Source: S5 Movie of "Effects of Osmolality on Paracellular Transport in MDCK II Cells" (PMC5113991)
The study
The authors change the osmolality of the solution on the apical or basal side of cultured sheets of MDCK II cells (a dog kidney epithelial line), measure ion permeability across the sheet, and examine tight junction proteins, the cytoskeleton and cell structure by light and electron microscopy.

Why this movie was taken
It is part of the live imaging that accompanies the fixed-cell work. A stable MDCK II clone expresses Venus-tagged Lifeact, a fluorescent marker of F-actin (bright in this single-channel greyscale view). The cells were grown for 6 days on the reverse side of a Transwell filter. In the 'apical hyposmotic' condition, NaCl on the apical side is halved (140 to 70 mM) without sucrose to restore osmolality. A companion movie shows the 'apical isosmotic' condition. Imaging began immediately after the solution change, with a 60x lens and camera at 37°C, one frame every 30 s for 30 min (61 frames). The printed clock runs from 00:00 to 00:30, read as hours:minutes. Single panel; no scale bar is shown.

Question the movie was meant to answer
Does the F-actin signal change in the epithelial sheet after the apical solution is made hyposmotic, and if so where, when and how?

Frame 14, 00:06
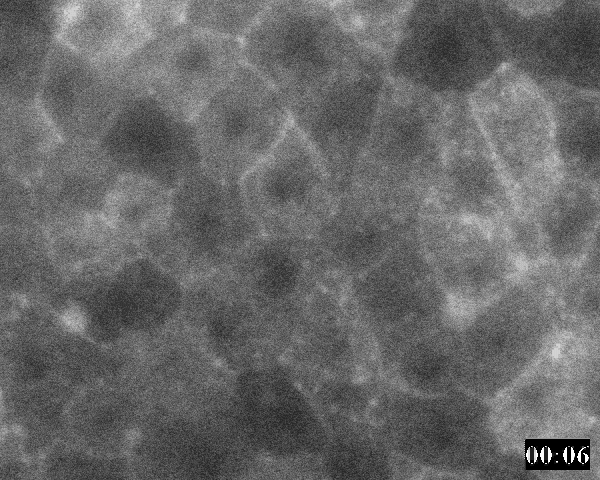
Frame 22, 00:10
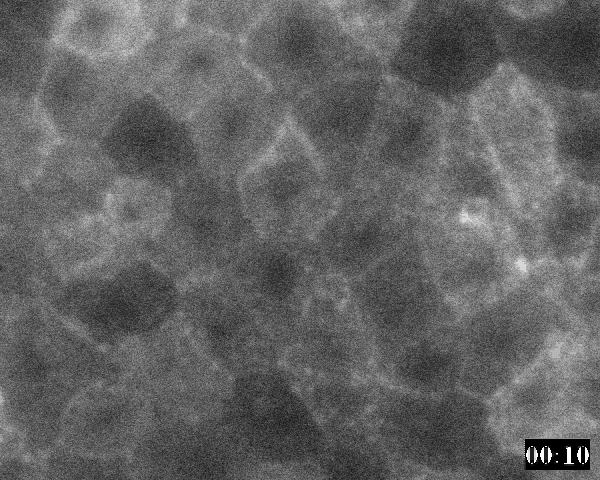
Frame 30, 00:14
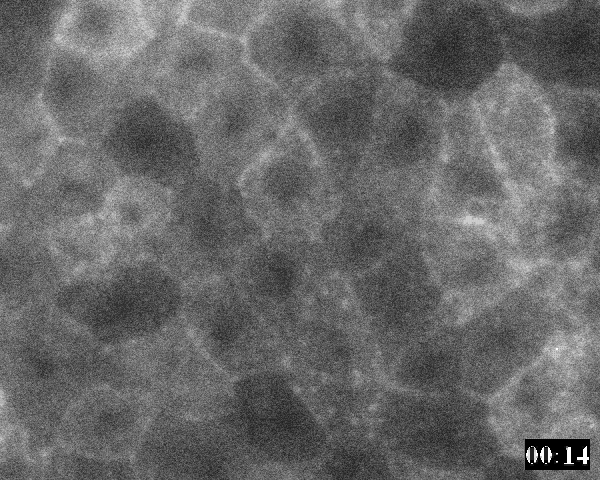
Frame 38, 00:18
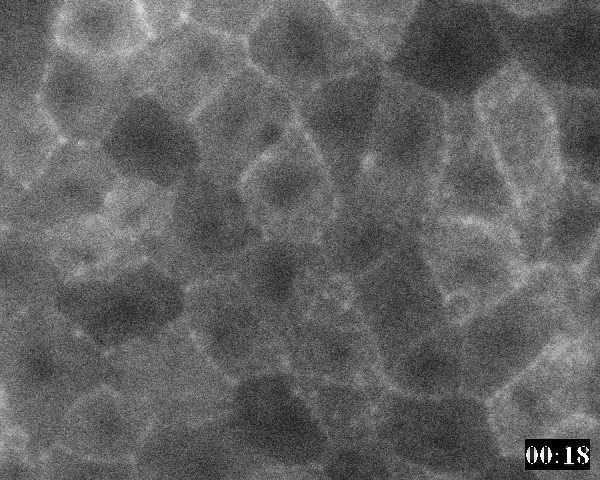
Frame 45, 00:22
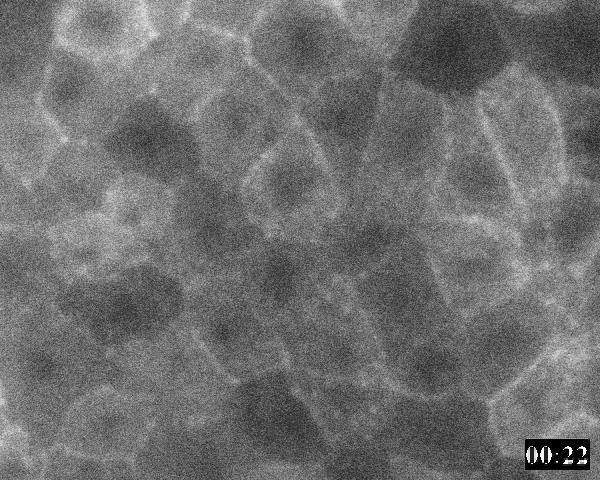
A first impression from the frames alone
One cell hosts most of the strong events, moving from site to site around its edge. Frames show a patch at this cell's lower vertex (00:05-00:06), a ring at its upper edge (00:08-00:14), a compact spot at its right corner (about 00:10-00:12), a small ring back at the lower vertex (about 00:17-00:21) and a weaker focus at the upper edge (00:23-00:25). Most other cells in the field show no strong event. Inference: the response may be set by the state of a cell (contractility, swelling, claudin-2 content) rather than by isolated weak contacts, or one event may shift load to the next site. High probe expression could also make events here easier to see.

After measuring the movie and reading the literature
One busy cell, but no true hotspot
After the fluid above a kidney-cell sheet is diluted, one cell shows four short-lived actin changes on its edge, but it touches only 3 of the 20 strong bright events in the field, no more than chance gives some cell, so it is not shown to be special.

Tests first. The claim needs a per-cell count against random placement, a repeat in another field, a spacing test, and a readout of cell state. The first three were run and give no support; the fourth cannot be run on these movies.

When the apical solution is diluted, MDCK II cells form transient actin-rich blebs at cell contacts. The first reader noticed that one bright cell seemed to host most of them in turn and proposed that cell state sets the response.

Four of the five named events are real: a patch at the lower vertex (f12-17), a focus that opens into a ring on the upper edge (f18-29), a compact spot at the right corner (f21-27) and a faint dark-centred ring at the lower vertex (about f30-43). The late upper-edge focus is a standing bright edge, not a transient.

Dominance fails. The cell touches 3 of 20 strong bright events and 3 of 36 overall, and 26 of 46 cells touch a strong one. The strongest, z 45 and z 40, lie on other cells. Random placement gives some cell as many hits in 37% of draws for the 8 largest events and nearly always for the strong set; the most favourable choice gives 16-18%. Only a cell named beforehand would look unusual (p 0.004-0.01). The second hyposmotic field, S6, also shows no excess: at most 4 of 14 strong events on one cell, p 0.51. With few events, modest bias could be missed.

Sequential travel is not supported. Two events overlap, and the onset spacing is ordinary (63% of random triplets are at least as spaced). Ownership is ambiguous too, because the upper ring bulges onto the neighbour's side. Brightness may have drawn the eye: two of three sites are about 1.25 times field level.

The events themselves depend on the treatment in the movies compared: 16 strong events lasting three frames or more in S5, 11 in S6 and 0 in the isosmotic S4, with one isosmotic movie only. The paper already reports this, at various contact regions, and gives no per-cell distribution in the parts read.

I tried an alternative, that single contacts are weak and refire. Two sites in S5 and one in S6 do fire twice, but pair counts are borderline in S5 (p 0.03-0.15) and at chance in S6. It remains unproven.

Seen: scattered, transient junctional actin events. Untested: cell state, claudin-2 content, load transfer. The verdict covers two fields: the blebs are real and reported; the special cell is most likely chance plus visibility.

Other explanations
1. Cell state (swelling, contractility, claudin-2). About 7%. For: the uncorrected p values. Against: no excess per cell in S5 or S6, strongest events elsewhere. Untested cause: no tension, volume or claudin-2 readout in these movies.

2. Brightness and salience. Likely contributor to why the reader picked this cell. Local level is 1.24-1.25 times field at 2 of 3 sites, 1.00 at the third; the stronger events sit at 0.88-0.96. Perception itself is untested.

3. Load shift to the next site. Under 3%. Two events overlap; the minimum onset gap (3 frames) is matched or exceeded in 63% of random triplets. n=3, so the test is weak.

4. Weak individual contact sites. About 8%, not exclusive with the best explanation. For: in S5 (138,438) fires at f4-7 and f11-16, (366,158) at f3-6 and f35-41; same-site pairs p 0.03-0.15 by threshold, uncorrected. Against: S6 has one strong repeat, (282,345) at f31-33 and f42-47, and its pair counts are no more than chance (p 0.42, 0.63, 1.0).

5. Focus or display artefact. Rejected for the main events: local, many frames long, ring-shaped, while S4's detections are mostly 1-2 frame whole-field jumps (f4-5, f14-15, f24-25).

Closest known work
PMC5113991 (source, opened): reports the same events at various contacts. Left over: per-cell distribution, which here is negative.
PMC10778383 (opened in passages): nearest on unequal blebbing. Only some HT1080 cells bleb, biased to edges poor in vimentin. Same idea of cell and edge bias; differs in isolated fibrosarcoma cells under Arp2/3 inhibition.
Abstract openings only: PMC5709380, PMC5532237 (bleb initiation and site selection); PMC6888685, PMC8346120 (tricellulin and angulin-1 in paracellular water flux).
Rho flares at leaks: recalled, searched, no matching open paper returned, so untested. Nothing positive is left as new.

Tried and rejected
- Dominant cell: came out against (3 of 20).
- Cell-level clustering in S6: came out against (max 4 of 14 on one cell, p 0.51).
- Late upper-edge event: not detected.
- Sequential order: overlap, and onset spacing not unusual.
- Same-site recurrence: borderline in S5, chance level in S6; this went against my own alternative.
- Detector limits: the bright detector recovers the patch, upper ring and spot seen by eye but misses dark-centred rings. The dark detector finds 5 in S5, 2 in S6, 38 in S4, but only 3 in S4 last 3 frames or more. The annulus score failed on the upper ring (0.10, against 0.11 at control sites).
- Could not be run: uniform-expression cells, more fields, tension or volume readout.

